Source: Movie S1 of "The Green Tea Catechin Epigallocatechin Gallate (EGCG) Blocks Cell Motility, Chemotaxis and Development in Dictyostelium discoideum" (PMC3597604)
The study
The authors place starving amoebae of the social amoeba Dictyostelium, which normally gather and develop into multicellular structures, on agar containing catechins, and test what these compounds do to the life cycle, cell movement and cAMP signalling.

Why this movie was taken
It is the basic time-lapse comparison of untreated and EGCG-treated cells. Strain AX4 is plated as a layer on thin 1% agar in buffer without nutrients. Phase contrast, no fluorescent marker. Two fields are shown together on a black background: upper left, labelled "no treatment"; lower right, labelled "3 mM EGCG" (EGCG soaked into the agar beforehand). Images were taken every minute; the stated duration is 16 h, but the file has only about 449 distinct frames, so the real interval between them is unsure. The delay between plating and the first frame is not stated. No clock or scale bar is visible in the first and last frames.

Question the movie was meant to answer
How do starving cells behave and organise over time with and without EGCG, and do timing, manner or outcome differ?

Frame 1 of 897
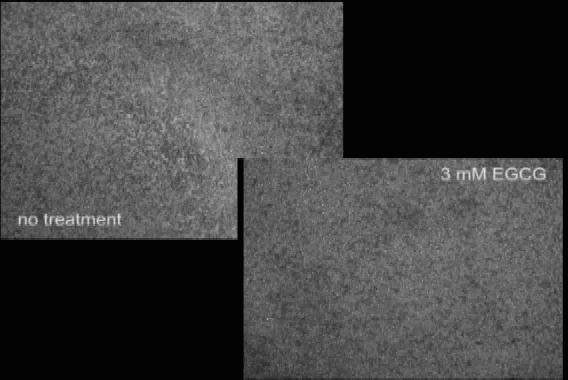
Both fields hold Dictyostelium amoebae that have been deprived of food, and each population is still a layer of separate, unaggregated cells. Phase contrast shows an even grain across both, with no streams, mounds or cleared ground between them.

In other work, starvation switches these cells from feeding and dividing to a shared developmental programme. Over several hours they make the cAMP receptor cAR1, the adenylyl cyclase ACA and a secreted phosphodiesterase. A cell that senses cAMP releases more of it, then briefly adapts while the phosphodiesterase clears the signal, so pulses travel through the layer as waves every several minutes. Cells crawl toward each oncoming wave, stick head to tail in streams and gather into mounds, which become slugs and finally fruiting bodies of stalk and spores.

EGCG could disturb this at several points: developmental gene expression, cAMP relay, motility or adhesion. Comparing when and how each layer gathers should help narrow these down, although cAMP itself is not measured here.

The untreated layer has faint, broad lighter and darker zones. Cells responding together to cAMP can change how a layer scatters light, but uneven density or illumination could look the same; only bands that travel would indicate signalling.

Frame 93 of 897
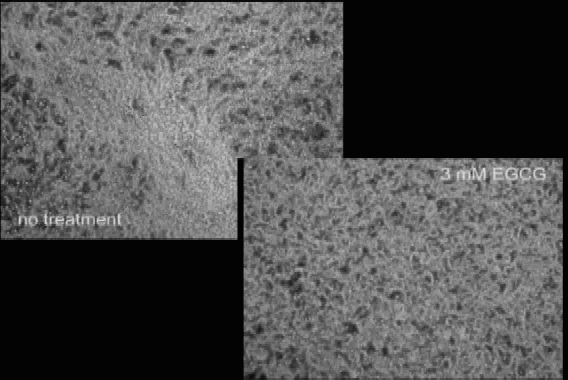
Both layers are now breaking up, but the EGCG-treated one starts first and without a common direction. Small dark patches appear throughout it about halfway through the interval, well before the untreated layer changes. They could be gaps left as cells pull together or small clumps of cells; brightness alone does not separate these here. By the end the treated cells form a fine mesh of short strands, and nothing has widened into cleared territories. This fits many local contacts or attractions with no dominant centre.

Untreated cells stay even for longer, then form patches first toward the edges of the field. A broad central region stays continuous, with elongated texture running toward it, so these cells may be orienting over a long distance toward a shared cAMP source. No travelling wave is resolved to prove it.

The pale untreated zone noted earlier stayed largely in place, so it was not itself a passing wave. EGCG evidently does not stop movement, and early coalescence may reflect altered signalling or adhesion, though different plating delays could also shift the timing.

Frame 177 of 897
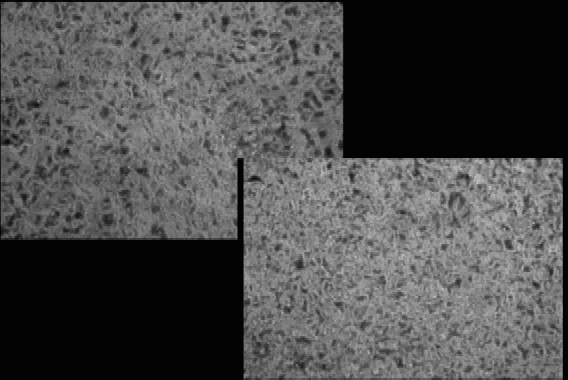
The untreated layer is still rearranging without committing to an aggregation centre. Early in the interval its dark patches grow and line up, in rows on one flank and as elongated slots between strands pointing toward the continuous central region, consistent with cells moving in a shared direction. That order then fades. Patches appear within the central region too, and by the end they are scattered more evenly, with no mound or thickened stream. Whether the patches are gaps or small clumps, they come and go, so the gathering they mark is still reversible. Probably cAMP signalling is still weak or its sources compete, and adhesion does not yet hold strands together, but neither is measured. The earlier suggestion of orientation toward one lasting source is therefore weakened.

EGCG-treated cells keep their fine mesh. Patches shift position but mostly stay small and show no lasting common direction; only late do a few darker arcs stand out, including a facing pair in the upper half. The early start has therefore not led to much faster aggregation. Both layers remain largely pre-aggregative; the clearest difference is the untreated cells' temporary long-range alignment.

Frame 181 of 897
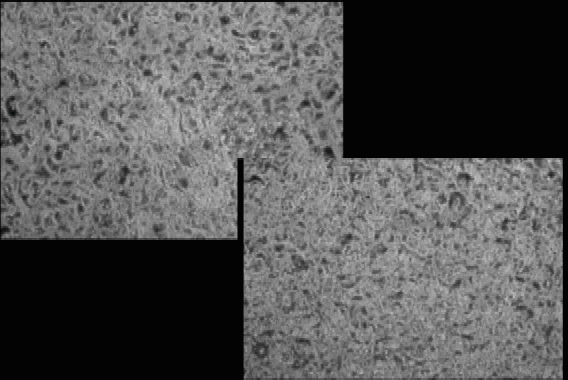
Untreated cells are probably lining up in short local files, without yet agreeing on a centre. Several compact dark patches have become curved slots edged by thin pale arcs of cells, most clearly beside and within the central region. Some patches keep their place while a prominent one near the lower edge partly disappears, so small groups can rearrange within a few frames; single cells are too small to follow here. The arcs face different ways, which fits contact-guided crawling or weak, competing cAMP sources better than one dominant source. No band with a moving front crosses the layer.

EGCG-treated cells also rearrange within a finer mesh, but a few places now look different. The facing dark arcs in the upper half persist, and a small faint ring is visible near one edge of the field. These are the sort of curved outline a young aggregate makes, so some treated cells may already be gathering. EGCG has not halved or halted movement in any obvious way, and neither layer has begun stable streaming.

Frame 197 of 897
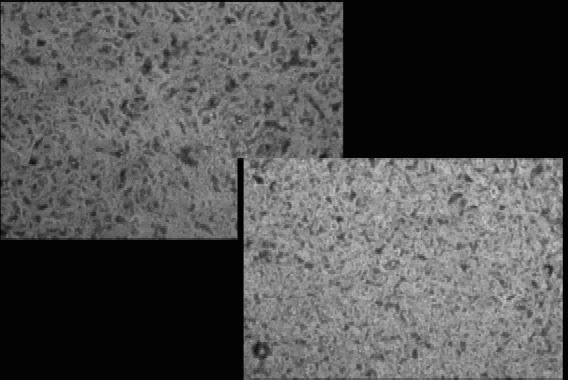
EGCG-treated cells now make the first lasting aggregate in either field. Near one edge of the layer, the faint ring darkens within a few frames and then keeps its place, as expected if cells pile up around a small centre. The facing arcs in the upper half behave differently: they fade by mid-interval, then a small dark spot returns at the same site, so gathering there lapses and restarts. The rest of the treated layer keeps its fine mesh.

Untreated cells are drawing into a coarser pattern, probably because contacts and short-range attraction hold neighbours together a little longer. In the central region a dark crescent appears early and then persists, probably an early aggregate edge, while patches nearer the upper edge merge into fewer, larger, irregular ones separated by thin files of cells. A straight slot also opens on the flank. These point in different directions, and no file thickens into a stream, so a dominant cAMP source remains unsupported.

EGCG has therefore not delayed the first commitment to a centre. Its cells gather locally, and without a wider pattern around them.

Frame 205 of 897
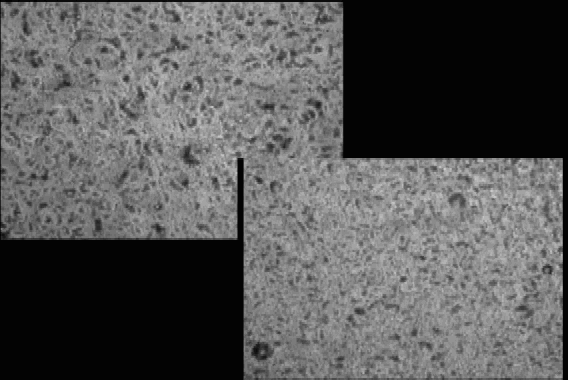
Untreated cells are still rearranging around one persistent crescent, so most of their contacts seem too brief to build a lasting network. A large irregular dark patch near the upper edge largely disappears, and the straight slot on the flank gives way to a row of small ones separated by thin arcs of cells. Other cells curve partly around patches in the upper part of the layer. The crescent in the central region keeps its place and size, which makes it the best candidate for a first untreated aggregate, but it does not yet close and no stream forms. The coarser pattern of a few frames ago is therefore remodelling rather than steadily growing.

EGCG-treated cells are ahead. The ring near the edge of the layer stays dark and compact, the interrupted site in the upper half re-forms as an arc, and a third, smaller focus appears near the opposite side. The fine mesh between them does not change. Treated cells are thus committing at a few separate points without drawing on the layer around them; whether this reflects early signalling or simply short range cannot be told from these images.

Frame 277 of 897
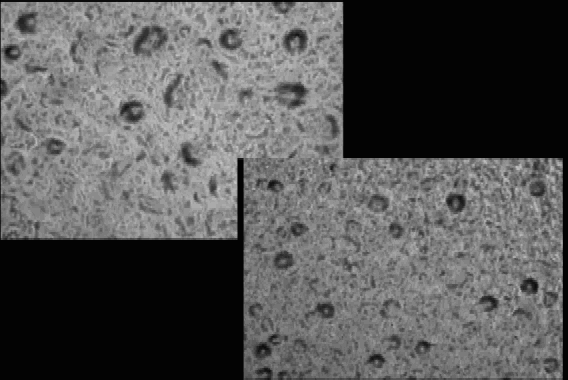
Both populations have now committed to centres: cells draw into compact aggregates that keep their place instead of dissolving like the earlier patches. EGCG-treated cells lead. Two clear foci were already visible at the start; one, an open arc, closes into a ring early in the interval, and many more appear soon after. Untreated cells first form crescents, one of which closes gradually into a ring in the central region, and several others round up late.

By the end, treated aggregates are smaller, rounder and roughly twice as numerous; untreated ones are larger and sometimes elongated. This suggests that EGCG-treated cells organise into smaller territories, perhaps through shorter-range cAMP signalling or more initiating centres. In other work, a mutant with weakened cAMP relay also makes smaller, more numerous aggregates with short streams [PMC4164351]. Neither layer shows long streams, so recruitment still looks local. In other work, ring-shaped aggregates can be rotating, but no rotation is resolved here.

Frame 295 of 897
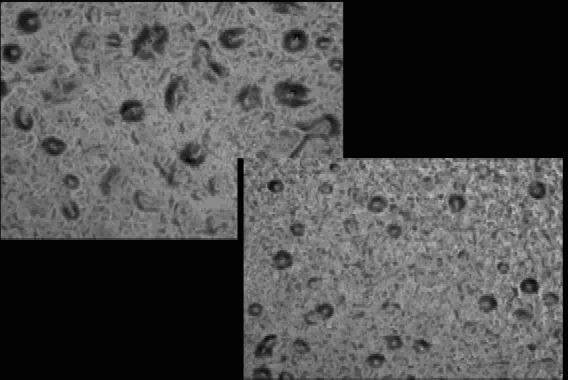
Untreated cells are now recruiting neighbours over longer distances, while EGCG-treated cells mostly consolidate the centres they already have. Beside the crescent at the untreated field's edge, a short, separate file of cells lengthens, then links to it as a forked strand: the first stream-like structure here. It assembles from aligned cells rather than growing out of the aggregate, which fits cells orienting to a shared signal, probably cAMP, and sticking together; neither is measured. Another crescent nearby fills in, an open aggregate near the opposite corner closes, and new small rings appear, so untreated aggregation is still spreading.

Under EGCG, most foci stay in place and remain small and round. One open arc closes, two close neighbours seem to join, and a few small foci appear, but no strands extend between them. Recruitment therefore still looks short-range.

The earlier twofold difference in number was provisional: untreated cells are catching up as their later centres appear, while the size difference persists.

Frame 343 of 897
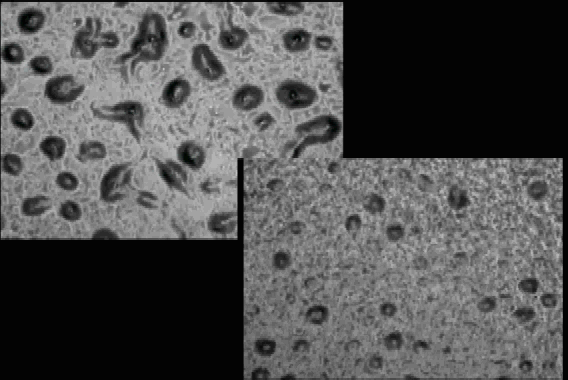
Untreated cells now aggregate by true streaming, while EGCG-treated cells keep to small, separate foci. The round aggregate near the middle of the untreated layer first gains a broad tail on one side, seen as two parallel dark edges. Below it, a separate file of cells forms, attaches and thickens, giving a three-armed aggregate. Short streams also feed several neighbours, crescents fill in, and the layer between aggregates thins, so recruitment is depleting the surrounding cells. Head-to-tail adhesion and relayed cAMP probably drive this, though neither is measured.

Under EGCG, two adjoining foci merge into one ring, a stretched one rounds up again, and a few new foci form. Some established ones pale or open into arcs while others darken, but nearly all remain recognisable at the same sites, so they loosen and tighten rather than dissolve. The surrounding layer stays dense and no streams reach into it. Treated cells can therefore gather and stay gathered, but each focus captures only nearby cells, perhaps because signalling is short-range or cells do not follow one another in files.

The treated cells' early lead is now gone, and untreated aggregates cover two to three times the area each.

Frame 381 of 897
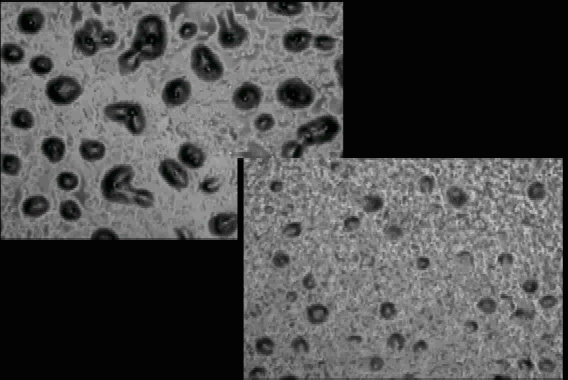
Untreated cells are finishing their streams and packing into compact mounds. In the central three-armed aggregate, the arms shorten steadily from their tips, leaving a stout, two-lobed mass. Nearby, a spindle-shaped aggregate draws in its pointed ends, a crescent closes, and the file beside another crescent joins it as a lobe. Cells at stream tips are probably still moving inward while adhesion holds the stream together, and fewer cells remain between aggregates to replace them. Darkening aggregate margins fit cells piling up into thicker mounds, though height is not measured.

EGCG-treated cells go on starting new centres without losing the old ones. Several small foci appear or strengthen, and established ones keep their sites, although an upper one pales. About a third more foci are visible by the end than at the start. The layer around them stays dense and no streams form, so initiation works while recruitment from a distance remains the weak step.

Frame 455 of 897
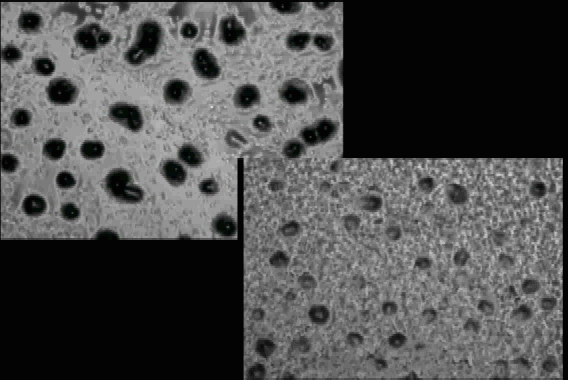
Untreated cells are rounding up into tight mounds. Remaining streams pull in: the forked tail on an upper aggregate is absorbed by mid-interval, and the side arm of the crescent-shaped aggregate shortens and thickens. Mounds darken and their pale centres shrink to points, which fits cells piling into domes, probably through cell adhesion and continued inward movement; no tips are visible. The long aggregate at the field's edge does not simply round up but pinches into two lobes beside a third, so one stream can yield several mounds, perhaps around separate signalling centres.

A thin arc of leftover cells appears between mounds, fades, then returns as a narrow loop, so cells missed by the streams can still gather, but too sparsely to hold together quickly.

Under EGCG, more foci appear and many darken, while the existing ones keep their sites. One faint focus in the upper half strengthens, an open arc lower down closes, and one thick ring stands out. None becomes as dense as the untreated mounds, and the layer between them stays crowded and grows more granular. Local gathering is thus progressing slowly; what is missing is recruitment of the surrounding cells.

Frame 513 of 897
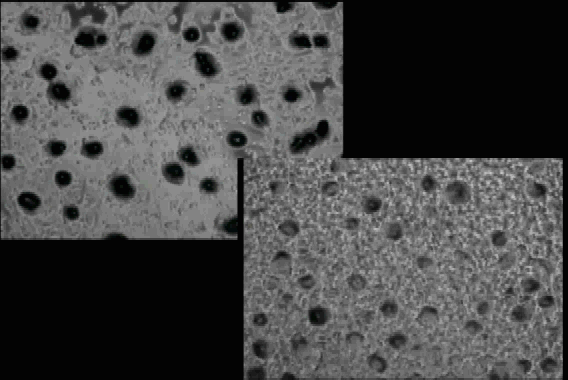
Untreated cells are condensing into tight mounds. The lobed mound low in the field absorbs its side arm by mid-interval, and the long upper aggregate draws in more slowly. The narrow loop of latecomers closes quickly into a ring, then thickens, so these cells can now hold together. Many mounds cover less agar by the end, about a quarter less in total, probably because adhesion and inward movement pile cells upward, although height is not measured. One mound moves until it touches its neighbour, and another develops a pointed end, but a tip cannot be confirmed.

The lobes of the edge aggregate draw into contact as a chain of three, each keeping its own bright centre, and the end lobe begins to tilt away from the others. Pressing together has therefore not merged them.

Under EGCG, foci keep their sites but lose or gain compactness. One in the upper half strengthens and small rings form, while several pale and another loosens to an arc. The thick ring fills its centre late, so local compaction is possible. The surrounding layer nevertheless stays dense, so most cells remain unrecruited.

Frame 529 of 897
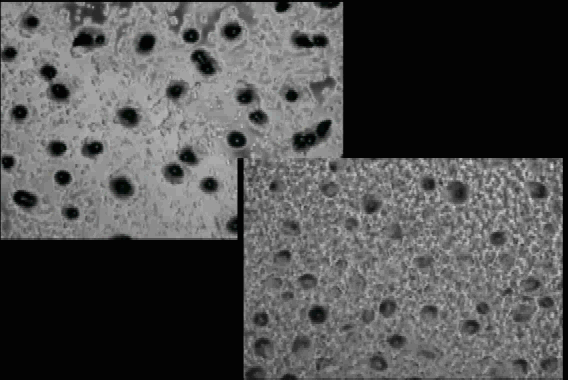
Untreated mounds are probably moving from packing to reshaping, and perhaps beginning to form tips. Several now have a compact dark core set toward one side of a greyer skirt, most clearly in the pair left of the central mound, as expected if cells pile up into an asymmetric dome; height is not measured. The small bright points are more likely light focused by the domes than holes. One low mound stretches lengthwise, and the long upper aggregate develops two lobes with separate bright points, so cells within a mound are still rearranging. In the chain at the field's edge, the end lobe parts from its neighbours and draws out to a point. None of these is yet a clear tip.

EGCG-treated cells continue to tighten and loosen at fixed sites: an open arc closes into a small round focus and another focus low in the field darkens, while established foci in the upper half and centre pale. The dense surrounding layer remains unrecruited.

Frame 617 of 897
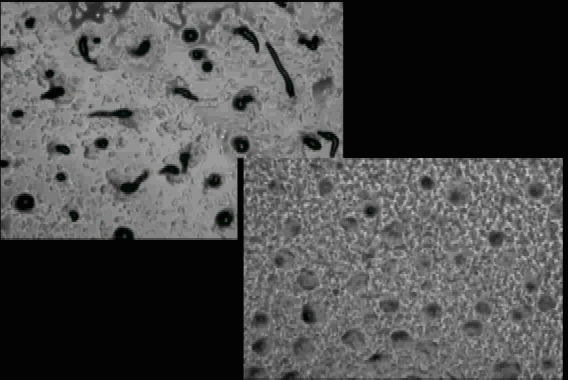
Untreated mounds are now transforming into fingers, the step that leads toward slugs or fruiting bodies. The central mound sends out a projection by mid-interval that lengthens steadily while its base stays nearly in place; a low mound extends in the opposite direction. A small mound toward one side makes the longest finger, so tip formation does not simply wait for large size. In other work, prestalk cells sort to the top of the mound and form a tip that becomes the front of the slug [PMC6345914]; cell types are not visible here. The fingers point different ways, suggesting each mound chooses its own axis. Other mounds stay round, two neighbours fuse late, and the long two-lobed aggregate separates into two domes. The edge aggregate's pointed lobe, which I hesitated to call a tip, lengthens and bends, so it probably was one.

Under EGCG, the thick ring shrinks to a lopsided core and a large upper focus pales. Another focus compacts, and most others still occupy their earlier sites, but none forms a finger and the layer stays dense. The block therefore appears to lie in recruitment and in the step from a small focus to a tipped mound.

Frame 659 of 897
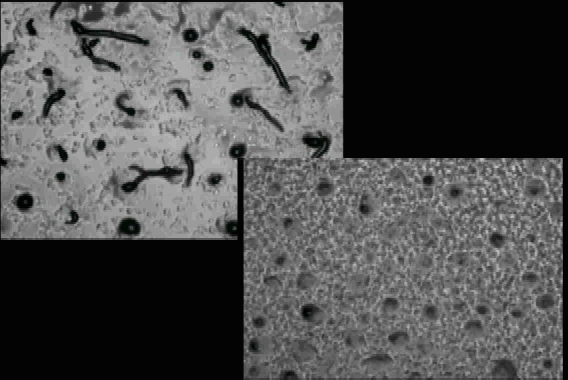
Untreated mounds are turning most of their mass into fingers, probably first fingers or early slugs, as cells behind each tip crawl in the same direction inside a shared sheath. The mound right of centre stays compact until after mid-interval, then quickly sends out a long, thin finger, so mounds enter this step at different times. An upper mound stretches across to a neighbour and becomes a long rod. Fingers can also meet: the low mound's finger reaches those of the pair beside it and forms a chain, but a fork then appears and one partner separates, so this was contact or overlap rather than lasting fusion. The central mound's own finger stays straight and apart, then abruptly curls into a hook, perhaps because its tip lifts or loses its hold on the agar. Several round mounds still make no finger, including large ones.

Under EGCG, the lopsided core rounds up and darkens and two upper foci strengthen, while others in the lower half pale. No finger forms, and the dense layer remains, so the treated foci hold their places without developing further.

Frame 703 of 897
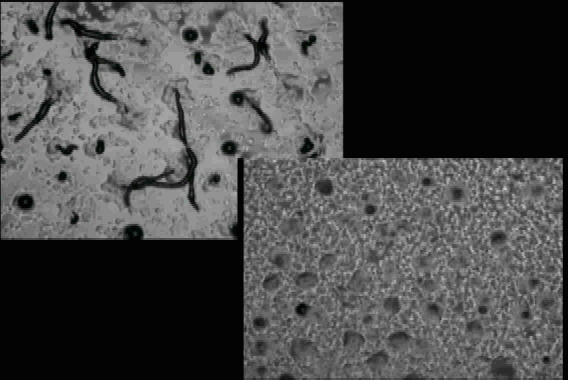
Untreated fingers are becoming migrating slugs: cells empty from their mound bases and move forward, probably inside a shared slime sheath. The finger on the left flank advances away from the mounds while its rear thins, and the long upper rods lose one end to a pale trace as their mass shifts to the other.

Some fingers evidently stand off the agar before crawling. The hooked finger abruptly lies flat and reaches the upper group, supporting my suggestion that its tip had lifted. Another, blurred and foreshortened to a spot mid-interval, suddenly appears full length late, reaching the central chain. This is too fast for growth, so it probably toppled. The chain's members slide past and beside one another, keeping distinct outlines, again favouring contact over fusion. Large round mounds still make no finger.

Under EGCG, the lopsided core loses its skirt and condenses into a small dark ball, and open arcs strengthen in the lower half while other foci fade. Local compaction occurs, but the dense layer remains and no finger forms.

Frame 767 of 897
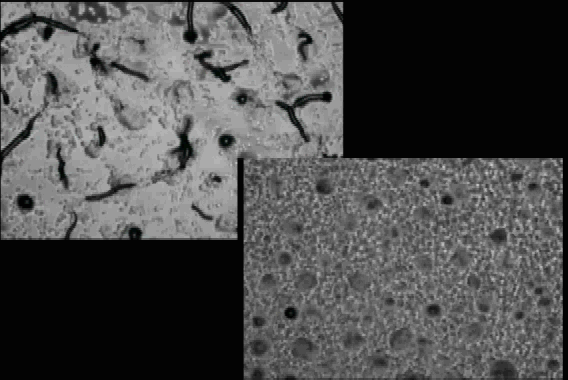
Untreated slugs are now independent travellers, each moving as a unit while neighbours go separate ways. The central chain comes apart. A short lower slug breaks free early, and a longer one leaves by mid-interval, trailing a ragged strip, probably collapsed sheath and shed cells. This supports contact rather than fusion. The remainder bunches into a thick clump with a blurred upward projection, perhaps partly off the agar; whether it is culminating is unclear.

Small late mounds also stretch into short slugs, so size does not prevent migration. A finger leaves the mound right of centre by a thin trail and meets another slug in a Y. One large round mound near the top abruptly shows a finger late, probably an upright one that fell, so "no finger" may have been too strong for mounds viewed end-on.

Under EGCG, the dark ball becomes rounder, gains a bright centre like untreated mounds and shifts sideways; an upper focus also compacts and moves. A few groups can therefore cohere, but others fade, no slug forms and the dense layer remains.

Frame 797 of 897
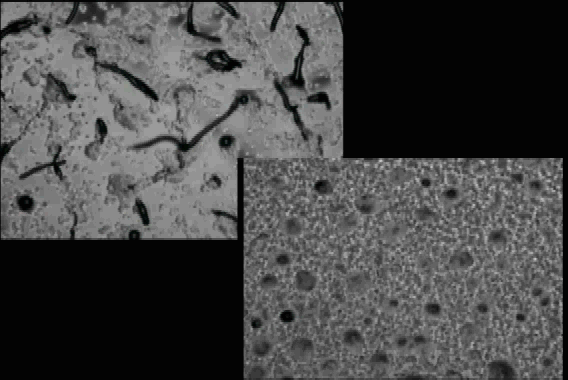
Untreated slugs are still migrating and regrouping rather than clearly culminating. The central clump, which I thought might be culminating, sends out a second blurred finger early. Both fingers lengthen steadily in opposite directions while the clump empties to a small node, so it was two slug-like groups separating, each probably led by its own tip. The longer finger sharpens as it reaches a round mound, probably as it settles onto the agar. The lower slug abruptly swings around its trail end, then shortens and thickens. Near the upper group, two side-by-side slugs become one thick body; fusion and overlap look alike here. A forked slug bends its arms into a ring, and the flank slug leaves only a thin trail. One upright-looking slug gains a flared base, but no stalk or spore head is clear.

EGCG-treated foci keep reshaping where they are: several darken into compact spots, a large lower one gives way to two small ones, and another pales. The dense layer remains and no slug forms, so compaction alone does not bring these groups to slug formation.

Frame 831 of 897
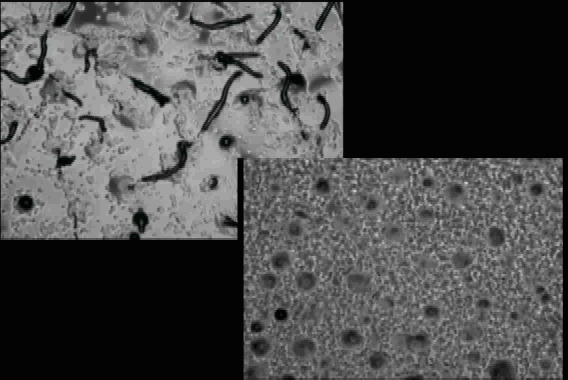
Untreated slugs are separating and changing posture, and a few may be preparing to culminate. The two groups sharing the central node part completely: one draws away from the round mound it had reached, which stays intact, so that was contact only. The other swings its front downward and pulls the node's remaining cells along as its rear. This confirms two independent slugs, each probably steered by its own tip.

The slugs do not take every cell with them. At mound bases they abandoned, faint residues thicken into grey arcs and patches, probably cells left behind that are gathering again.

The ring formed by the forked slug opens into diverging arms, while another branched slug retracts into a stout body. Low in the field, a slug shortens into a dark, rounded body with a small point, and the diagonal slug grows thicker and blunter. Slugs rounding up before culmination look like this, but so do slugs tilting upward; no stalk or spore head is visible. The upright-looking slug collapses toward its base, so its flare did not lead to a visible stalk.

Under EGCG, the two foci left by the earlier split merge again, another focus enlarges and darkens, and a formerly compact one loosens. Cohesion remains reversible, without slugs.

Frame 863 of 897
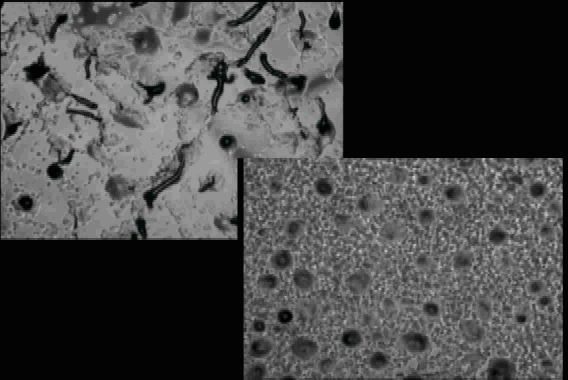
Untreated slugs now differ in posture, and one or two may be starting to culminate, with cells gathering at a base beneath an upright tip. The best candidate is a curved slug near the right edge: its lower end swells by mid-interval while its upper end narrows, leaving a flask with a thin point. In other work, prestalk cells then build a stalk down through such a base, but no stalk or spore head is visible here, and a slug lifting off the agar could look the same. The diagonal slug also contracts into a stout, lobed body, and a stubby one on the left flank curls, then rounds into a ball with a short rod beside it.

Other slugs keep migrating. The two that shared the central node draw farther apart along a thin trail; the lower one pulls its rear off the node, and the upper one's front becomes a knot as it meets the upper group, which breaks up.

Left-behind cells are meanwhile aggregating a second time. At one abandoned mound base near the centre, the grey arc closes into a ring with a pale middle, much like the first aggregates, and patches at other old bases darken.

Under EGCG, the rejoined pair rounds into one focus and several others compact, while some pale. None elongates, and the dense layer remains.

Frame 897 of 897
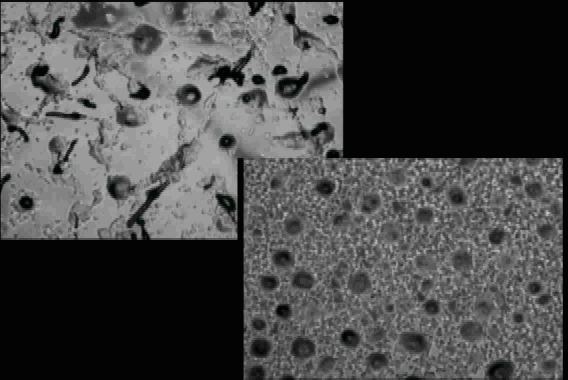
Untreated groups end the movie in a mix of migration, rounding up and renewed aggregation, with no clear stalk or spore head. The lower slug from the shared node advances as a straight rod and leaves a broad trail, while the upper one bunches into a many-armed knot. Near the knot, a curved slug curls into a C and rounds into a compact blob, and its neighbour becomes a pointed, ring-like body. Both could be culminating, but slugs lifting off the agar look similar. The flask-shaped slug near the right edge bends into an arch, and the ball on the left flank thins into a rod with a small base, so neither went on to culminate here.

Cells left at abandoned mound bases complete new rings at three or more sites, darkening around pale centres. Shed cells evidently keep the ability to aggregate after most of their mound has crawled away.

EGCG-treated foci keep their places, and overall the dark, compact area grows: several large pale ones thicken into rings or dense discs, though a few weaken. After starting earlier, these cells still form no streams, fingers or slugs, and most remain in the layer. EGCG therefore spares movement, initiation and lasting local gathering here, but prevents wide recruitment and the formation of tips; the movie cannot say whether cAMP relay, adhesion or gene expression is responsible, or whether these foci would develop much later.

